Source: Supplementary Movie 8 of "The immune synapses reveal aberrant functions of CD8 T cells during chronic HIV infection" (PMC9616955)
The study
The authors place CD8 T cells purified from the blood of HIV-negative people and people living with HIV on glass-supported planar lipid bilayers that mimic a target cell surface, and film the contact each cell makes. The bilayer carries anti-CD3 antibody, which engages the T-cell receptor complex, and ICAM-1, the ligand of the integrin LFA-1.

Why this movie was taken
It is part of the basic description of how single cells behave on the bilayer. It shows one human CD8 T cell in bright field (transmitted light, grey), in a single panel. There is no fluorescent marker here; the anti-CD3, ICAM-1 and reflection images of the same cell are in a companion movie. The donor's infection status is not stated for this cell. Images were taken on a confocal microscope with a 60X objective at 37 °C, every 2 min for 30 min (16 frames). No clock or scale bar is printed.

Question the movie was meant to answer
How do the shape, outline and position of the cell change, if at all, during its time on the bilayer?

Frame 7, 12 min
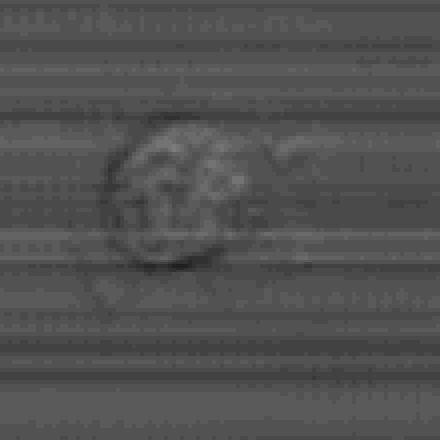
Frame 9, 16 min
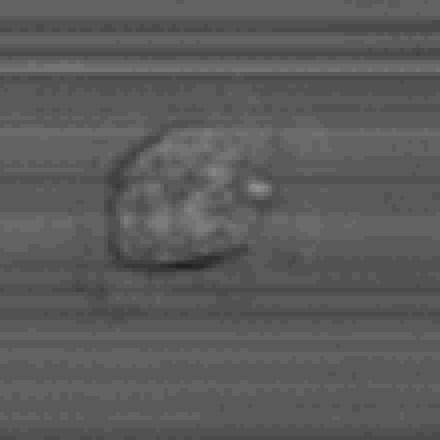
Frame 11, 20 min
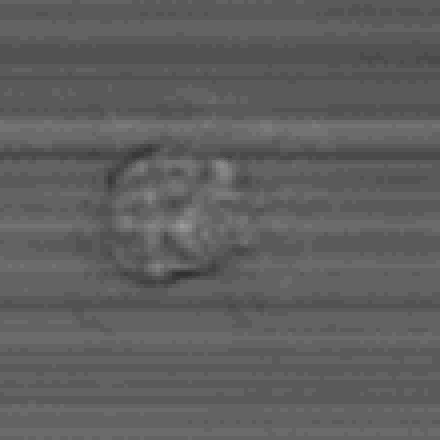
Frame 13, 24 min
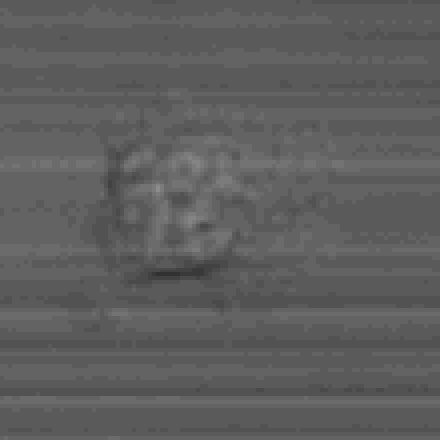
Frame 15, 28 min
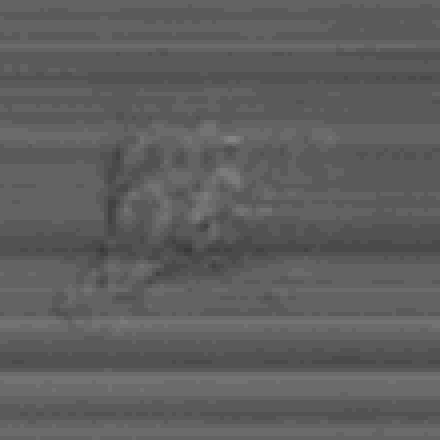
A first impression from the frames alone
One site on the perimeter is marked repeatedly for over ten minutes before the visible tail forms there. Seen: faint marks lie just beyond this corner at 12 min. The body makes a blunt corner beside it at 16 min with a faint patch outside, a compact bright spot appears there at 18 min, a faint patch is present at 24 min, and the body tapers into the same place from 26 min. The notes treat these as separate ruffles, folds or spots. Together they suggest one long-lived specialised site. From the notes: the companion reflection image shows a lobe there since about 10 min. Inference: a durable adhesion or cortical landmark (for example an LFA-1-rich focus, or a nascent ERM-rich uropod) may persist while the rest of the edge turns over, and later focus contraction and cytoplasm flow. If so, the late polarity was prepared during the apparently static plateau.

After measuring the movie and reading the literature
Late T-cell tail grows from an early lobe
In one CD8 T cell on an artificial target surface, the tail seen after 26 minutes grew from a flat foot attached at the same place since 8 to 10 minutes, but at least two other feet were similarly long-lived without becoming tails, so nothing yet shows the site was special.

This rests on one cell and one tail. The test that matters, whether the longest early lobe predicts the tail across many multifocal cells, could not be run; the only other multifocal cell could not be opened.

When this CD8 T cell flattens on the bilayer it does so as a few broad feet separated by notches. Bright field barely shows them; reflection and ICAM-1 images of the same cell show them plainly. Overlaying the two movies shows that the marks at 12, 18 and 26 min lie at 220-232 degrees, on or just beyond one lobe. That lobe is present in 12 of 12 frames from 8 min and keeps 77-100% of its 10-min contact. So the observation is right: the tail forms on a structure already present during the plateau. At 22 min the lobe is attached although whole-lobe bright-field texture is at background, so the on-off look is a matter of contrast.

The interpretation fares less well. Two other lobes also persist, keeping 86-100% and 60-100% of their 10-min contact, while the top and upper-left lobes turn over. Bright-field marks beat background at 10-24 min in 8 of 8 frames in the right lobe, against 6 of 8 in the tail lobe and 4 of 7 in the lower-right. That meets part of the first reader's own refutation criterion. ICAM-1 gives a mixed answer. At 10-20 min the tail lobe exceeds the lower-right lobe in 6 of 6 frames and the right lobe in 5 of 6, which favours a landmark; yet it is the brightest of five lobes in only 3 of 6, and falls below both in 4 of 4 frames at 22-28 min, when the tail forms. Anti-CD3 there is below the contact mean in 11 of 11 frames, unlike the tail of the one kinapse opened, although it spreads briefly toward the lobe at 22-24 min.

What is seen at 22-24 min is a change of shape: the lobe lengthens by about 20 px and its base narrows from 62 to 34 px. Its cause is untested, since actin, myosin, ERM and LFA-1 state were not imaged.

The tail lobe was the longest from 10 min at two usable thresholds, but chance among three persistent lobes gives about one in three. Fig. 1d and Supplementary Fig. 2d show the lobe; the text describes only a stable, symmetrical lamellipodium. Late loss of synapse symmetry is known (PMC7049817). What remains is a one-cell description: an ordinary long-lived lobe became the tail.

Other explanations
1. Durable specialised tail landmark (LFA-1-rich focus or ERM-rich uropod precursor), about 15%. For: longest lobe from 10 min; ICAM-1 slightly above the whole-contact mean in 7 of 11 frames (12-22 and 30 min, by 0.04-0.27) and above the two other persistent lobes in most plateau frames. Against: the excess is small and reverses at 22-28 min, when the tail forms; two other lobes persist and are marked similarly often. ERM, myosin and LFA-1 conformation were not imaged.
2. Nascent uropod of a migrating cell, about 8%. Against: distal lobe area rises from about 3,000 to 4,900 px (22 to 30 min) while the contact centroid shifts within about 15 px over 16-30 min; lobe anti-CD3 is below the whole-contact mean in 11 of 11 frames from 10 min, though this is usual for peripheral lobes. In the one kinapse opened the tail carries the anti-CD3 cluster. For: anti-CD3 extends briefly toward the lobe (radius 90: 109 at 22 min, 136 at 24, 69 at 28) and at 20-24 min is higher there (68-75) than in the right lobe (38-42).
3. Unrelated ruffles coinciding by chance, about 4%. Against: 12, 18 and 26 min marks at 220-232 deg on one continuous contact. For: the 10, 12 and 22 min peaks lie just outside the IRM mask.
4. Scan-line noise, drift or focus artefact, about 3%. Against: survives destriping and appears in reflection and ICAM-1. A partly clipped fiducial jitters about 10-15 px, too little to create the lobe but comparable with the 20-px tip advance.

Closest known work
Nearest opened: PMC7049817 (Kumari 2020; passages). T cells on anti-CD3/ICAM-1 hold a symmetric synapse for about 10 min, then polarise by about 20 min with loss of WASP-dependent actin foci; LFA-1/ICAM-1 interaction is needed for symmetry breaking. Same: time course and ligands. Different: mouse CD4 cells on coated glass, and no test in the passages read of whether the future tail is an earlier lobe. What is left as new is only that description in one human CD8 cell.
PMC5775504 (Mayya 2018; opened): human CD8 T cells alternate synapse and kinapse on anti-CD3/ICAM-1. Same system; whole-cell motility, not edge history.
PMC7463699 (abstract opening only): spreading fibroblasts establish a non-protruding rear; different cell and not a lobe.
PMC3619129 (abstract opening only): ERM proteins and flotillins promote T-cell uropods; relevant only to the untested ERM idea.
Sims 2007 (synapse symmetry breaking), cited in both opened papers, was not read.

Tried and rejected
Not possible here: prediction across cells; a second multifocal cell (Movie 15); actin, myosin, ERM, LFA-1 state. IRM threshold 0.5 fragments the mask. First robustness script crashed on empty sectors and was rerun. A reliable pixel size could not be set: the Fig. 1d bar and published areas disagree, so sizes stay in pixels. Strong ICAM-1 focus and uropod-like anti-CD3 concentration at the site: not found, but the modest ICAM-1 excess at 10-20 min over the two other persistent lobes counts against my reading. The brief anti-CD3 extension toward the lobe was not tested for significance. My first draft wrongly gave the lower-right texture count as 5 of 8; it is 4 of 7.

